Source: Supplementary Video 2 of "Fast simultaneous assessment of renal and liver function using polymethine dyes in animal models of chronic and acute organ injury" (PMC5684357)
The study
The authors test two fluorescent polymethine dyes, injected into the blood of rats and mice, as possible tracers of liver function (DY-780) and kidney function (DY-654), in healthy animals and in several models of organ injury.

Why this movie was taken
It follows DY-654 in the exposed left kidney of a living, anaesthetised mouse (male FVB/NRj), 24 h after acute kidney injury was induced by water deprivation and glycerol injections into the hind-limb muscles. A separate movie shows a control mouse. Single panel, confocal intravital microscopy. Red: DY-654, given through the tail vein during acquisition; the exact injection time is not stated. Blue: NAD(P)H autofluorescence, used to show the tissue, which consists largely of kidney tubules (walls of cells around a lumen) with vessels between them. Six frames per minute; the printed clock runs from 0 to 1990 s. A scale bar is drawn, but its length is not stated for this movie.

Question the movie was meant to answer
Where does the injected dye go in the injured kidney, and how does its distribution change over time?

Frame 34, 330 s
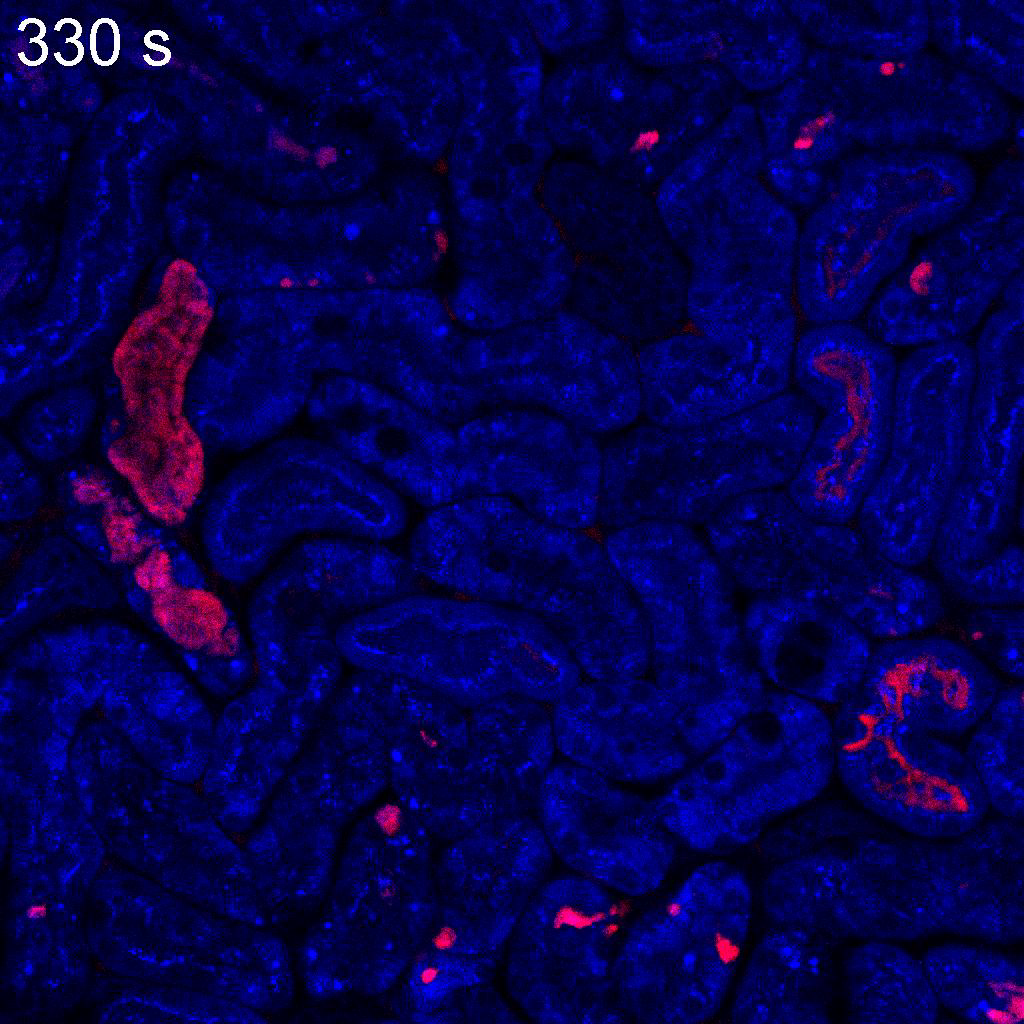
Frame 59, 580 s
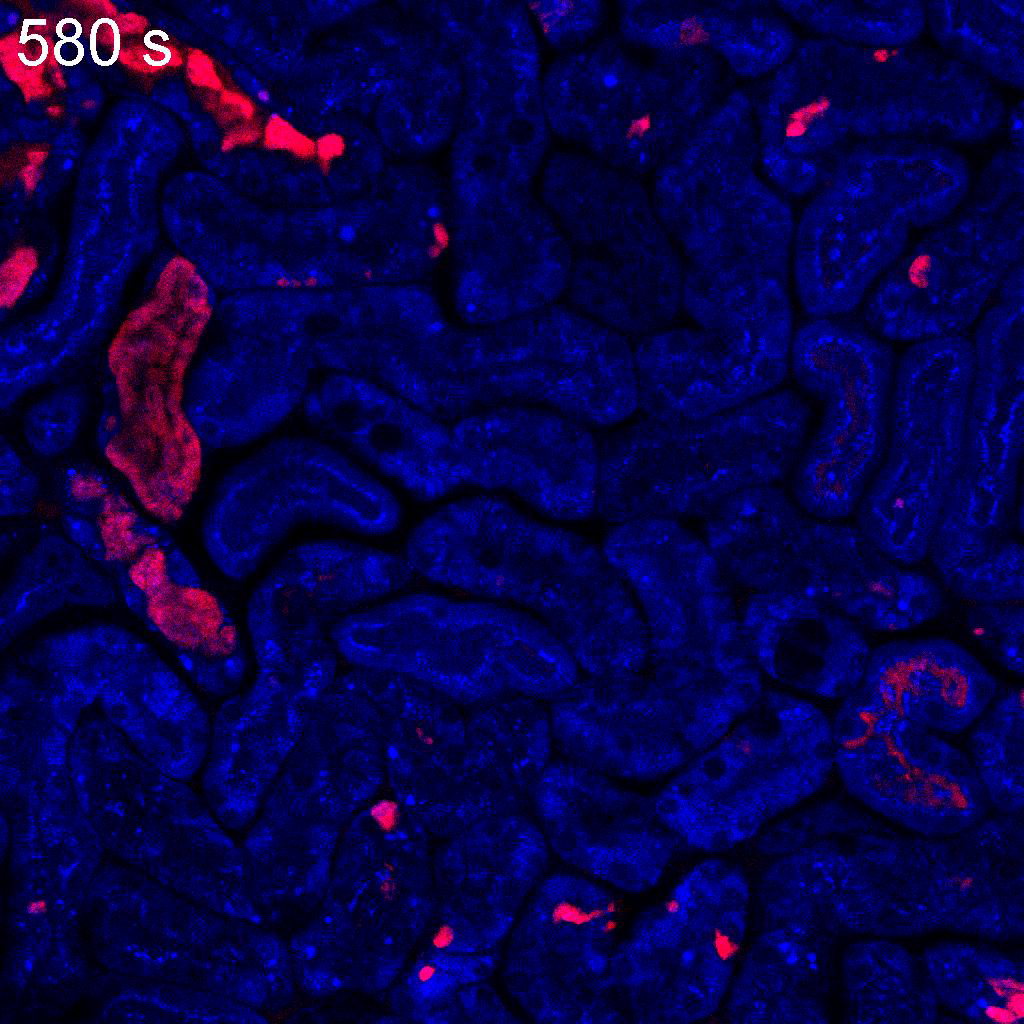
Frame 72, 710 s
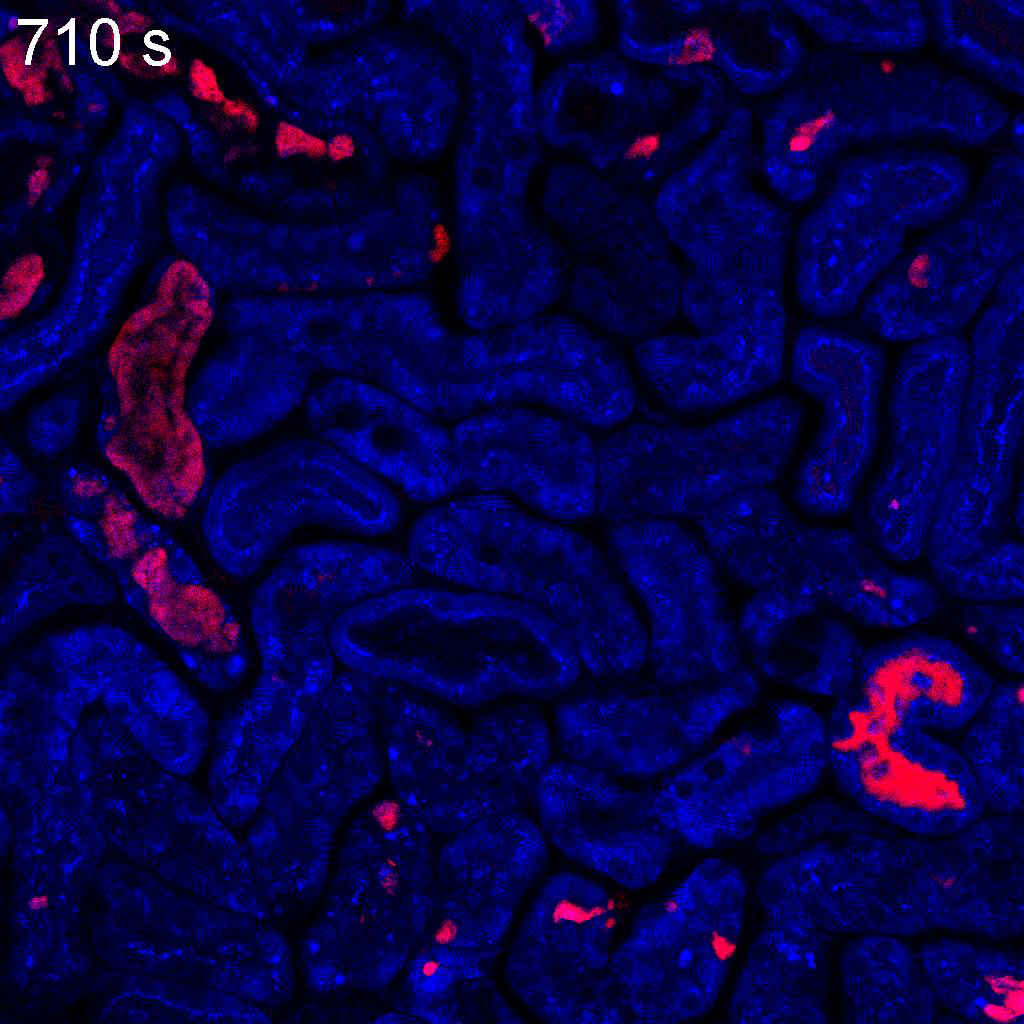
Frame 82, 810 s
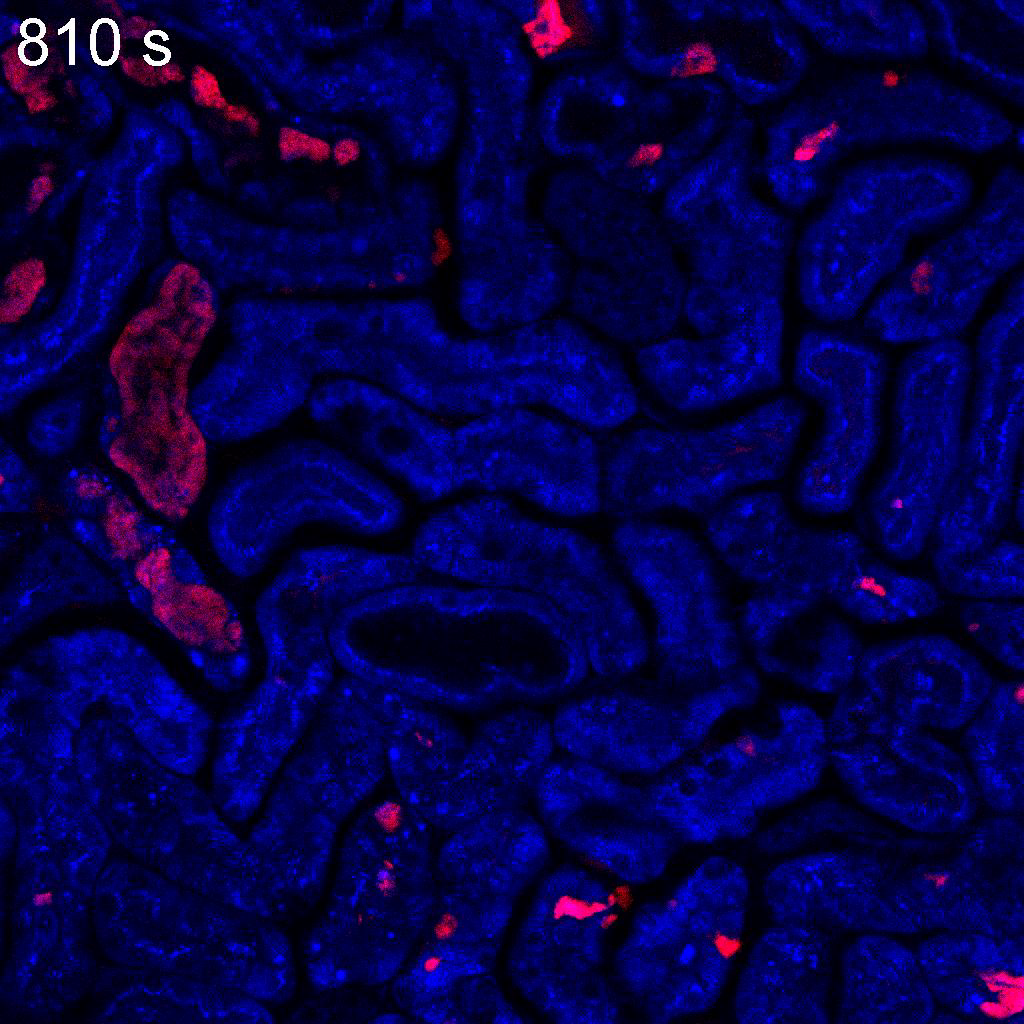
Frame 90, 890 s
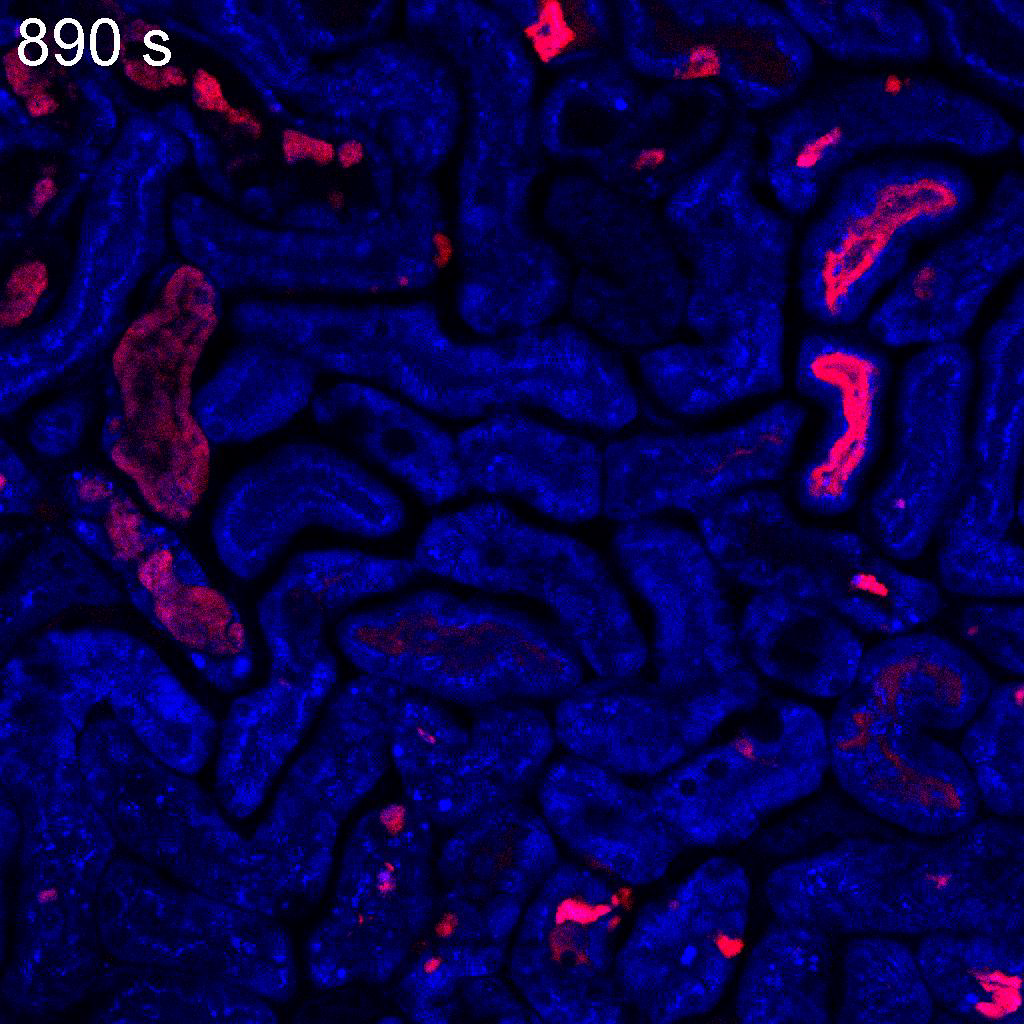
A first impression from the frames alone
A dim tubule stains from its outer rim as capillaries refill, suggesting entry from the blood side. Seen: stain begins at 130-140 s with the second capillary wave, at the outer rim of one end, then occupies nearly the whole profile including the wall; most other tubules have dye only in the lumen. It peaks near 430-450 s, long after capillary dye fell, and then fades slowly. Inference: dead epithelium with a leaky basal side that binds dye is most likely. A segment that takes up the dye by basolateral organic-anion transport, or a cast fed from an out-of-plane lumen, are alternatives. If basal entry is right, DY-654 would act as a marker of dead tubules as well as a filtration tracer.

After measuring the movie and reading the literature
One injured kidney tubule stains from its rim
In one injured mouse kidney, one end of one dim tubule takes up an injected dye first along its blood-facing edge, then throughout, and loses it slowly; this fits the source paper's own report that the dye stains dead tubule cells, but no death stain or depth stack was taken here.

No death stain, depth stack or inhibitor was used in this movie, so the cause of what follows is untested here.

Most tubules in the field show dye in the lumen. One dim, NAD(P)H-poor tubule differs. It stays clear while the first capillary wave passes at 80-100 s. When capillaries beside it fill at 140 s, its lower end lights up as a U round a dark centre. At 140 s the outer shell has 7% of its final signal and the centre 1.6%; at 150 s, 17% and 11%. Both differences exclude zero. By 160 s the lead is not resolved, and the upper half shows almost none. So the first reader's rim-first claim holds for 1 of 2 bodies, at one end. The lumpy neighbour stains as interior lumps. Across 34 red bodies, 7 were rim-first, 7 core-first and 20 neither, so this is no general pattern.

The lower end's rise follows local vessels (rank correlation 0.68) more than remote ones (0.29). However, the tissue moves slightly when vessels brighten, and allowing for that the value falls to 0.50; for the upper half it vanishes. The gains do persist after the tissue returns to place, so a passing focus change is not enough. Signal peaks near 440-450 s, long after local vessel dye has fallen, and ends at about a fifth to a quarter of peak.

Dead, leaky epithelium is the best explanation. The paper gives the needed test in the same model, though not in this tubule: DY-654 accumulates only in propidium-iodide-positive cells. Published work links PI-positive tubule cells to reduced blue autofluorescence and cyanine retention to proteins of dead cells. Low NAD(P)H alone does not predict staining, as a dimmer tubule stays unstained. Supply from an out-of-plane lumen remains a real alternative, especially for the upper half and the neighbour. Uptake by living cells is less likely: 0 of 3 dim control profiles retained dye and the authors found no active uptake.

The suggested lesson, that DY-654 marks dead tubule cells, is already in the paper, which describes positive walls, apparent leak through these cells into the lumen, and PI-positive identity; Figure 5B appears to contain a similarly stained profile. What is left is the order of arrival at one end of one tubule and its time course: a small kinetic detail that needs more tubules, mice and depth stacks.

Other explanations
1. Dye from an out-of-plane lumen, or along the tubule, about 20% for A; for B, luminal debris or cast about 50%. For: staining spreads along A from its lower end, upper A has almost no rim lead or vessel coupling after movement correction, and the paper shows dye-positive luminal debris. Against, lower A only: wall stains before centre. Needs a z-stack; none exists for this field.
2. Basolateral organic-anion transport in living cells, about 8%. For: blood-side order and later loss. Against: no such wall staining seen in the control movie, 0 of 3 dim control profiles retain dye, and the authors report no active uptake. Needs an inhibitor; not done.
3. Focus shift, movement or overlying capillary, about 7%. For: movement goes with vessel pulses (0.77). Against: steps persist after position recovers, stain follows the wall, neighbouring tissue stays at 0.5-1.6.
4. For the fade only, bleaching instead of washout: open. The supplement reports little bleaching of DY-654 in a plate reader, not under this laser.

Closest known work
Nearest: PMC5684357 (source, opened), same dye, model and movie; reports positive walls, apparent leak through cells, PI-positive identity. Left over: order of arrival at one end of one tubule, and its time course.
PMC4770755 (opened, passages): carboxylated cyanines HQ5 and 800CW bind cytoplasmic proteins of dead cells; different dyes, tumours and cell culture.
PMC10362041 (opened, passages): intravital kidney imaging, PI-positive tubule cells have reduced blue autofluorescence; ischaemia, different tracers.
PMC7497446, PMC8110618, PMC8687856 (abstracts only): 800CW-based necrosis-avid agents.

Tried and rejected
Rim-first as a general pattern: rejected, 7 rim-first, 7 core-first, 20 neither of 34 bodies. Rim-first in B: rejected. Rim-first in upper A: one frame, tiny, treated as unsupported. Vessel coupling as clean proof of blood-side entry: rejected, confounded with movement. Dimness as predictor: rejected. Area of long-lasting red as injury measure: rejected, 3.1% AKI v 2.3% control. Passing focus artefact: rejected because steps persist. A first run of the body count failed for memory. Nine literature... searches listed as checks found no report of basal-first cyanine entry into tubules, in open titles and abstracts only.

